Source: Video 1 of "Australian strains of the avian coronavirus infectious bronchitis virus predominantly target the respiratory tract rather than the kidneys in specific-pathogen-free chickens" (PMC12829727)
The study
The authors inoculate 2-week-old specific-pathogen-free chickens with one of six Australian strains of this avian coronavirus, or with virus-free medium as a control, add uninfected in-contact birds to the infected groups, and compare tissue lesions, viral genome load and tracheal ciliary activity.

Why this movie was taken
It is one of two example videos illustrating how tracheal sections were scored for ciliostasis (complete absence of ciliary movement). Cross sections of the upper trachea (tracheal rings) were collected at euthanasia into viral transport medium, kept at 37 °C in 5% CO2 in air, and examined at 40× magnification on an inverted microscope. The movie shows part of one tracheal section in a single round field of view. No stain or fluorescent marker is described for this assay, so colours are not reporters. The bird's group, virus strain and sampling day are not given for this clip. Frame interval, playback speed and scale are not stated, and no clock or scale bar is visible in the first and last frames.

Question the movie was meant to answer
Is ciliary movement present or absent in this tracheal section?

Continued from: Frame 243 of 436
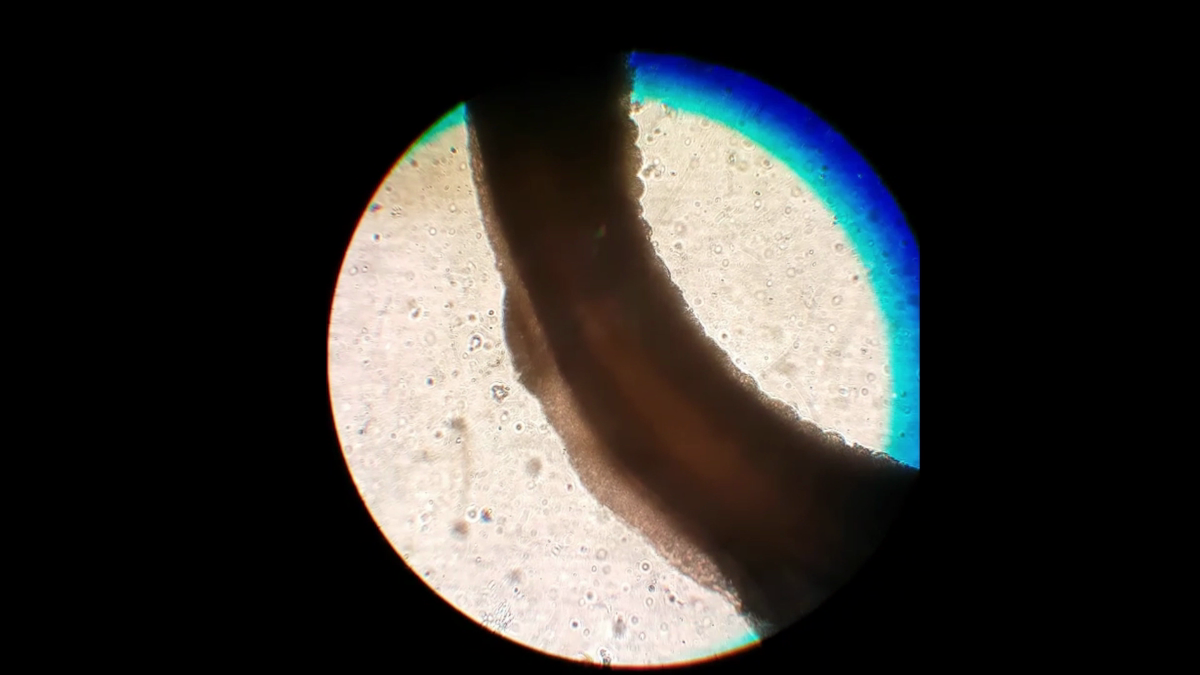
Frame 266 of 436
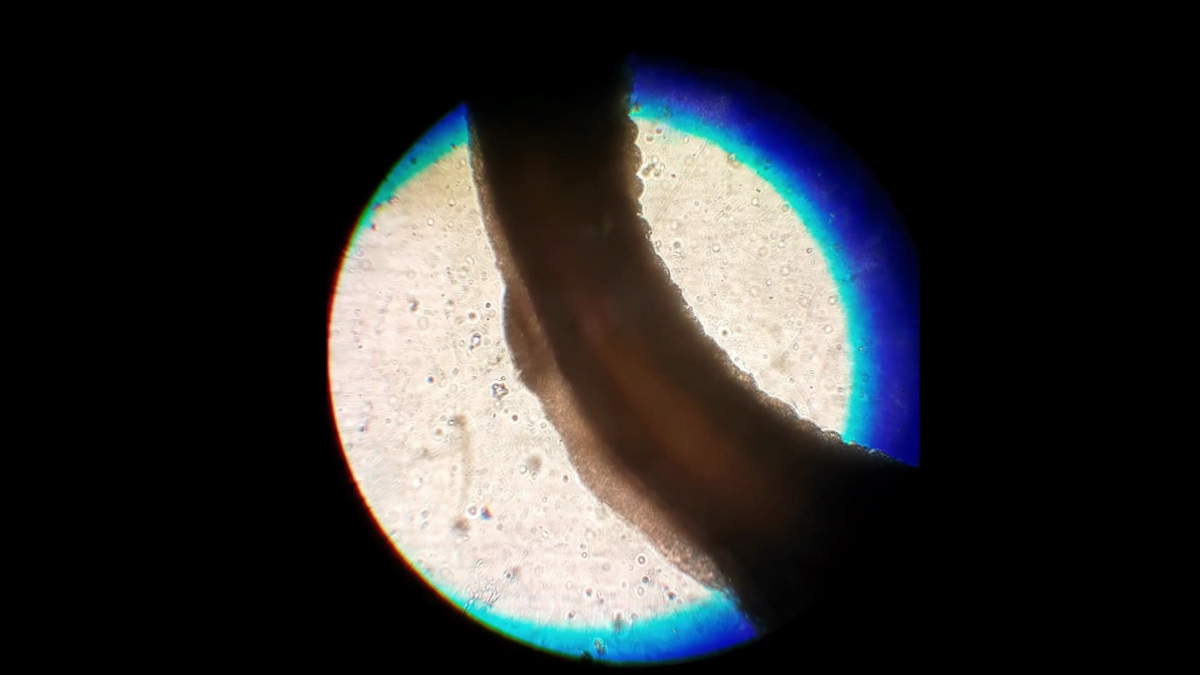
The cilia keep flickering along the luminal border, and outside the ring the granular cluster moves on with the stream along the wall. The mucosa keeps its scallops and bulges, and the clump beside it stays put. The dark rim retreats and then closes over the lumen again as the light path shifts, so bodies lost from view there have not been swept away.

The weak flow in the lumen needs a physiological qualification. A chicken's body is normally near 41 °C, and in other airway preparations ciliary beating slows on cooling because dynein's ATP-driven cycle depends on temperature. These sections were kept at 37 °C, and this one may have cooled further on the microscope, so even healthy cilia could beat more slowly than in the bird. Weak beating due to infection could look the same. The flicker shows that movement persists but does not give the force of each stroke.

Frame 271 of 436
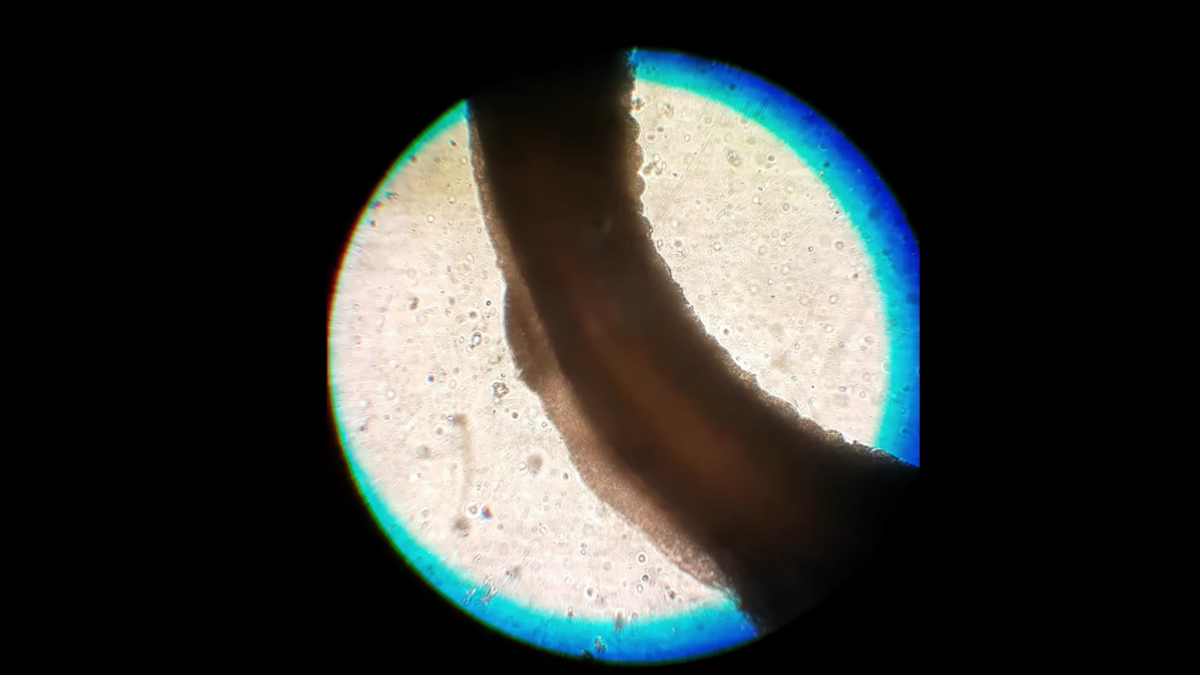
The cilia remain active along both the lobed and the more granular parts of the visible border, which flicker while the mucosa keeps its shape and the clump beside it stays put. Bodies at the far side of the lumen reappear as the light path recentres, confirming that they were hidden and not swept away.

The arc in view is only part of the tracheal ring, which matters because ciliary loss can be uneven. In other work, infectious bronchitis virus damages the tracheal epithelium in patches, and standard scoring examines several rings per bird, from the upper, middle and lower trachea (PMC6794438). Here the flicker is not confined to one short stretch, so widespread beating fits this arc better than a few surviving islands. Inactive cells scattered among beating ones would be missed at this scale, and the unseen part of the ring could differ. An uninfected or mildly affected bird could look the same.

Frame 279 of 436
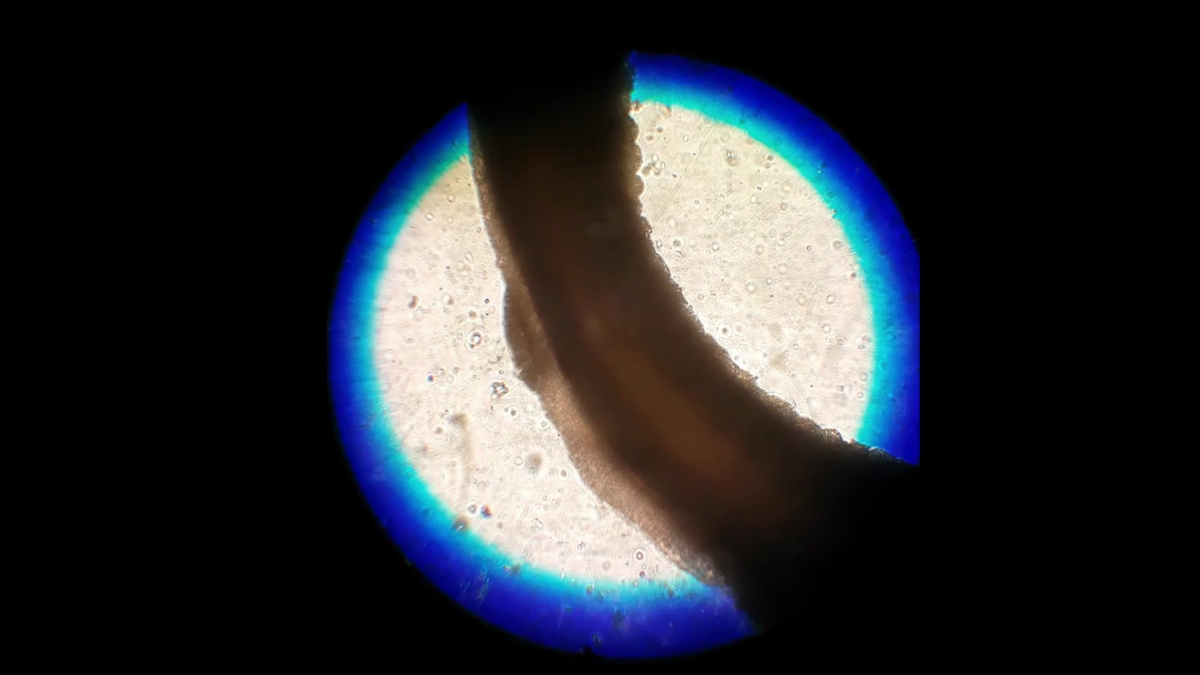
The luminal border continues to flicker while the mucosa keeps its scallops and bulges, so ciliary movement persists without shedding. Outside the ring, the granular cluster and smaller bodies keep travelling along the wall, even as the rim closes in. The rim itself is the eyepiece light path, so fading at the field's edge is not removal, but the drift of the bodies is real.

Some bodies and a faint curved strand outside the ring look blurred beside sharply focused neighbours, so they probably lie at other depths, though some could be dirt on the optics. Depth could explain why settled bodies stay still while others pass them. The strand could be mucus or a connective-tissue fibre freed by cutting. It neither bends nor drifts while bodies move nearby, so it is probably attached, outside the moving layer, or not in the sample at all.

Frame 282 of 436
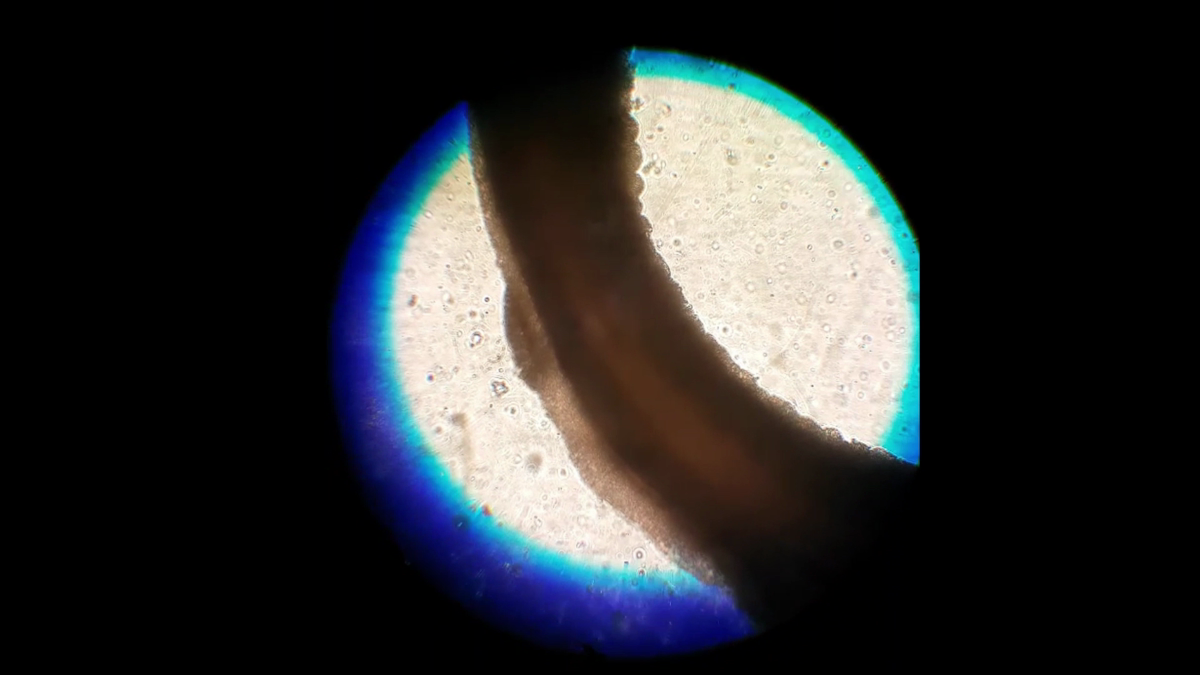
Even between these neighbouring frames, small patches of the luminal border change brightness while the mucosal outline stays fixed, so ciliary movement is visible as shimmer and not as a resolved stroke. The clump beside the mucosa stays put. Bodies fading outside the ring are being covered as the light path shifts; the few frames are too short for their drift to be obvious.

The way cilia work together helps to explain the appearance. In other airway epithelia, neighbouring cilia beat slightly out of phase, forming metachronal waves that keep mucus moving smoothly. Looking through a thick ring, many ciliated cells probably overlap along the line of sight, so their strokes would blend into patchy shimmer and not a shared back-and-forth movement. No travelling wave can be picked out along this border, so its coordination remains unknown.

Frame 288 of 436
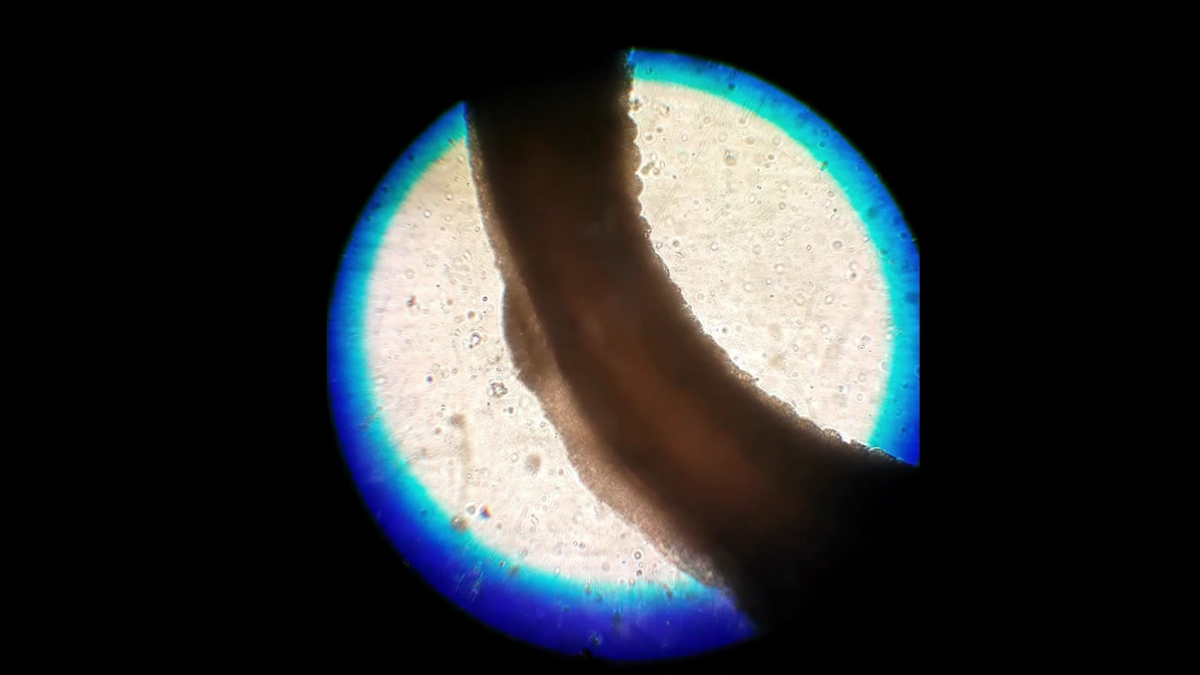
The ciliated border keeps flickering while the mucosa and the clump beside it stay in place. Outside the ring, settled bodies hidden in the last interval reappear in the same places as the light path recentres, so they were covered and not carried off. The granular cluster is still among the bodies moving along the wall.

The tissue's energy supply matters for this activity. With its blood supply cut, the epithelium depends on oxygen and any nutrients diffusing from the medium, plus its own reserves. In other airway cells, mitochondria packed beneath the cilia supply much of the ATP that dynein uses. Delay or handling after euthanasia could slow cilia even without virus, which is why the uninfected control birds are needed to interpret these scores. The continuing flicker implies that cells here still meet that demand, but not how much reserve remains.

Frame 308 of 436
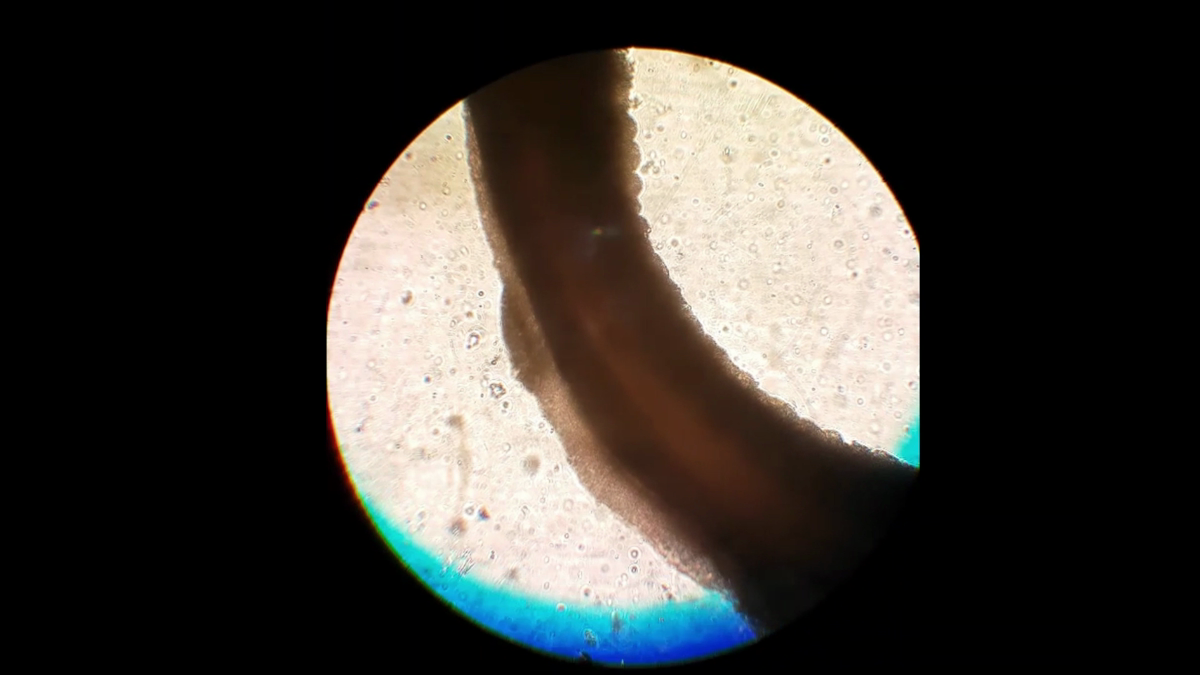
The cilia keep their rhythm at the luminal border, and the granular cluster comes out from under the dark rim further along the outer wall. The curved strand and most settled bodies hold their positions, so the cluster moves relative to them and not with the view.

Almost the whole visible lumen is now lit. Its bodies remain scattered, with no stream or cleared strip along the epithelium, although some creep slowly in different directions. Bodies that have settled would not record flow, and a stroke directed along the tracheal axis would not draw a stream in this plane.

The translucent lobe on the outer surface stays still. It is probably connective tissue left by dissection, perhaps with part of the tracheolateralis, a striated muscle that runs along the bird trachea. Such muscle normally contracts on nerve input, which cutting removes, whereas airway cilia beat on their own without nerves. A still wall beneath a flickering border fits that difference.

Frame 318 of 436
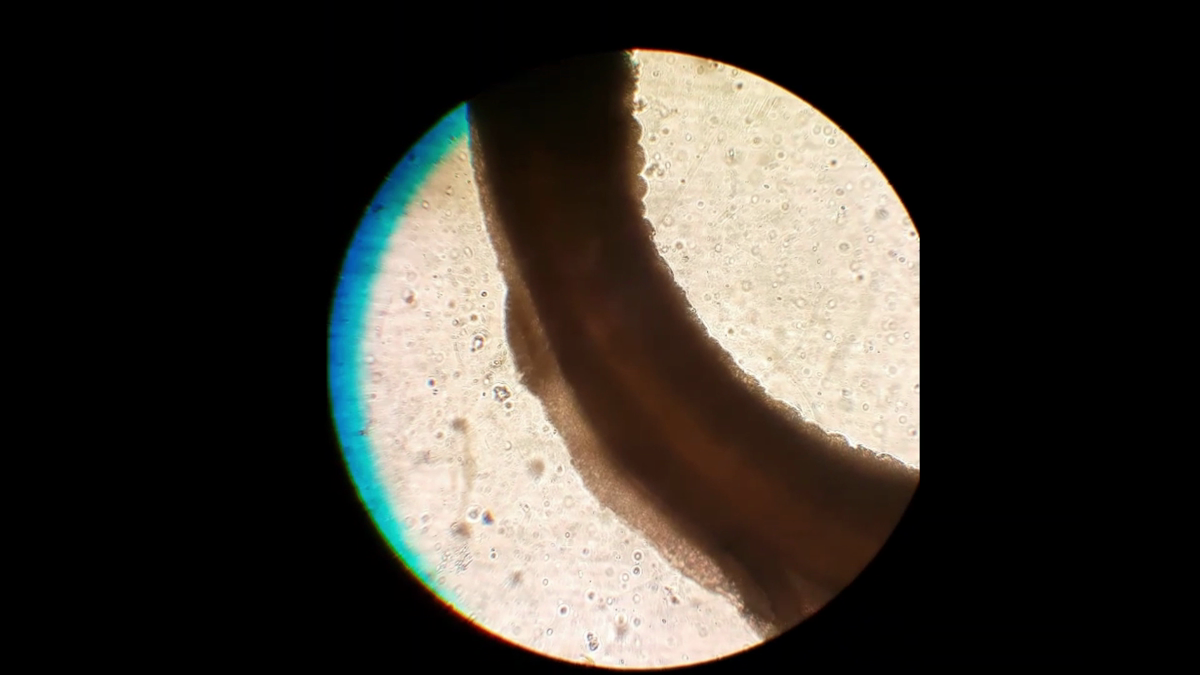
Ciliary movement persists, with the luminal border flickering more than the outer wall while no cell detaches. The section and settled bodies shift slightly together as the view moves, but outside the ring the granular cluster and other free bodies move beyond that shift, still along the wall.

A faint, blurred streak in the lumen, away from the epithelium, keeps its shape. It may be a mucus strand, though an optical mark could look similar. If it is mucus, its stillness suggests little flow there, but the way cilia grip mucus limits that inference. In other airway epithelia, cilia beat in a thin watery layer and their tips push the mucus resting just above, so mucus that has drifted off into the medium is no longer directly propelled. Cilia at the border can therefore beat without moving such a strand.

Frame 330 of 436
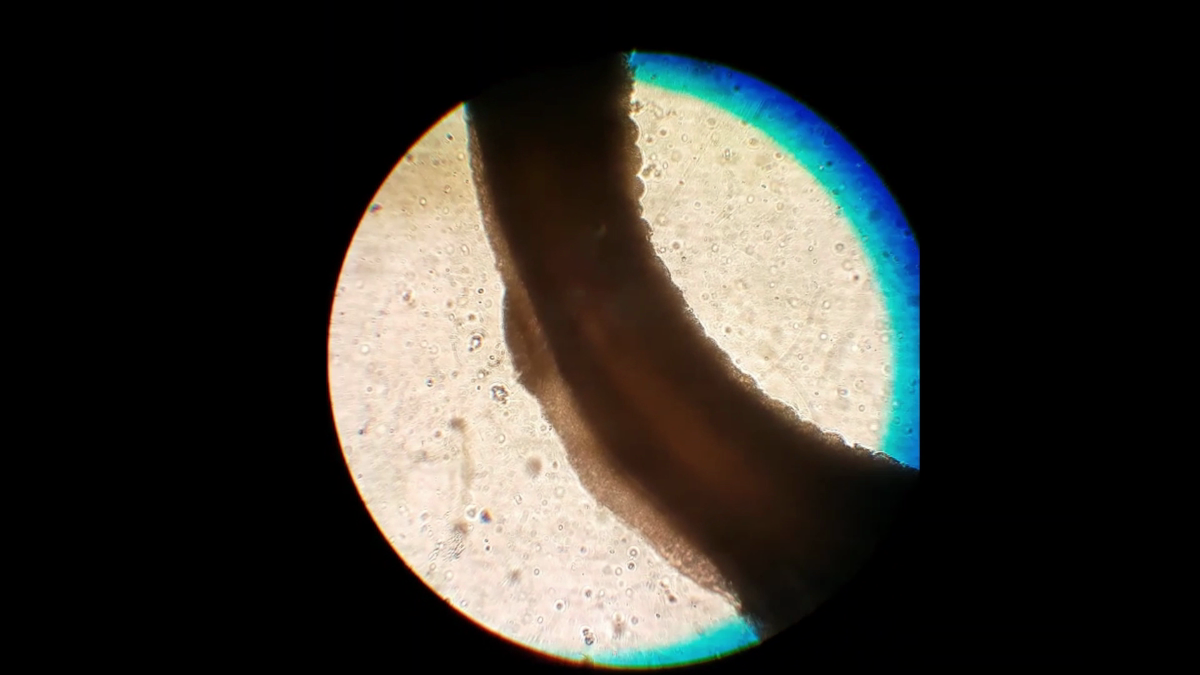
Both kinds of mucosal surface flicker: one stretch carries broad, rounded lobes, the neighbouring stretch is finely granular, and patches brighten and darken on each. Cilia are therefore probably beating on both. The flicker is stronger toward the granular end, which could mean denser or more vigorous cilia, but focus and contrast differ between the stretches and could do the same.

Folds or mucous glands cut at different angles could produce the difference in relief, as could local swelling or regrowth of the epithelium; in other work, infectious bronchitis virus causes both ciliary loss and epithelial hyperplasia (PMC5310907). The lobes neither rock nor deform visibly, so the movement is finer than this relief. The rim sweeping over the far side of the lumen is the light path shifting again. Outside the ring, the granular cluster has now been carried to the lower end of the curved strand, which itself stays put.

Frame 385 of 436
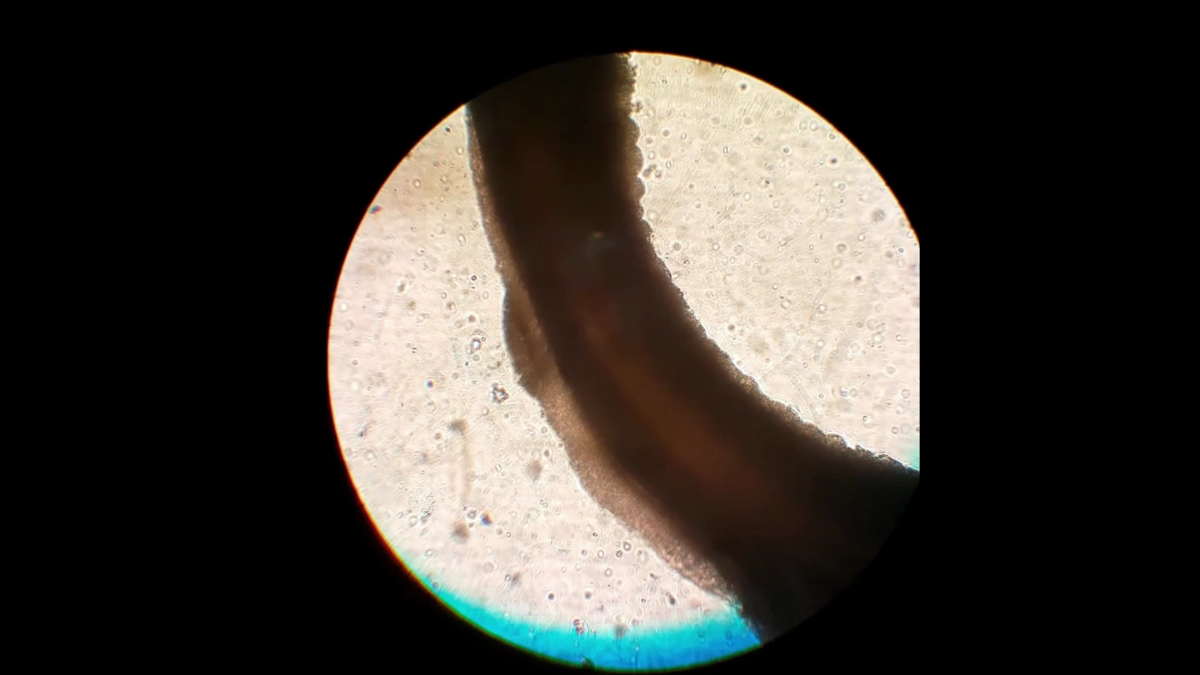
The cilia keep beating, with the luminal border still cycling about every seven frames while the lobes, the granular stretch and the clump hold their shape. Outside the ring, the granular cluster moves past the lower end of the fixed strand by roughly a third of the wall's thickness. In the lumen most bodies stay in place and others drift slowly, without a shared direction. The medium thus flows more clearly beside unciliated tissue than beside the cilia, so drift alone cannot locate its source.

A negative ciliostasis score captures only one stage of a possible infection. In other work, coronavirus replication in ciliated cells begins before their cilia are lost, and viral RNA can remain detectable after the epithelium regrows and beating returns. A section with beating cilia could therefore come from an uninfected, early-infected or recovering bird. This is probably why the authors also measured genome load and lesions.

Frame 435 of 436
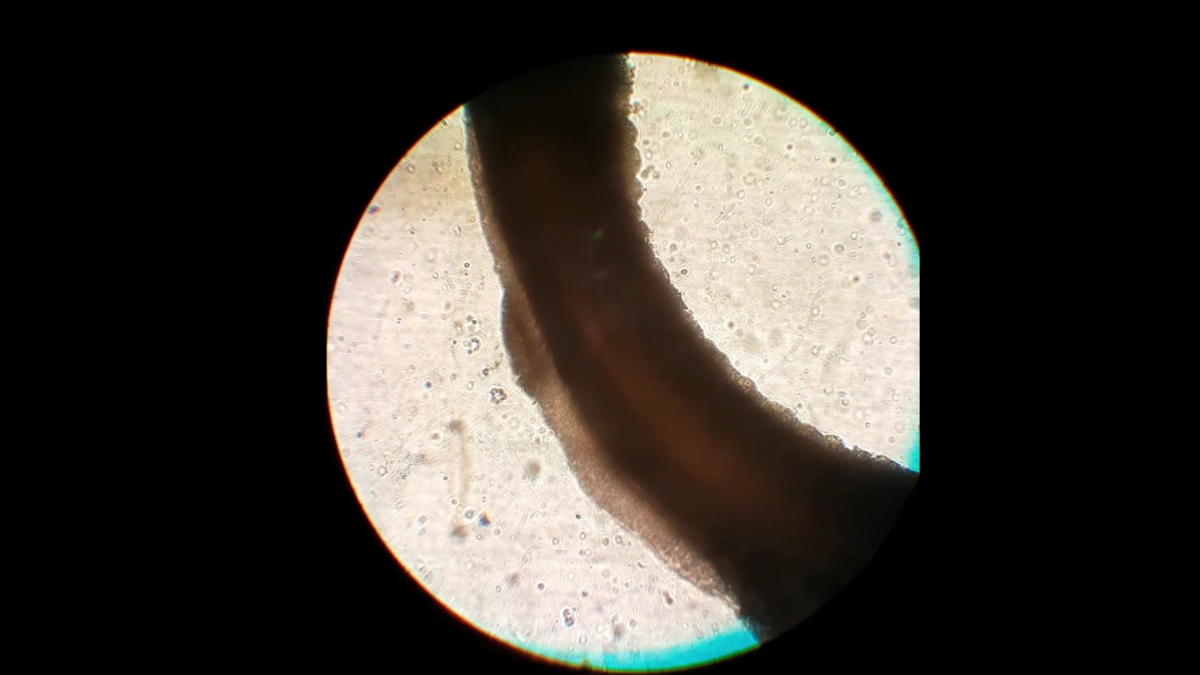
The tracheal epithelium stays attached and its cilia remain active to the end of the clip: the luminal border keeps flickering rhythmically while the lobes hold, no cell detaches and the clump beside it stays put. Slightly sharper lobes probably reflect a small focus change, not swelling.

Outside the ring, the granular cluster travels about another third of the wall's thickness, together with many smaller bodies, all in nearly the same direction along the outer surface. Most neighbours stay fixed, probably because they have settled. The connective tissue there has no cilia, so the stream could be return flow from the ciliated lumen, convection or handling of the dish, and nothing here separates these. In the lumen the slower drifting bodies take mixed directions.

The rhythmic flicker supports the authors' negative score directly: dynein still drives cilia along this border. Its strength, its extent in the unseen part of the ring and the bird's infection status remain unknown.

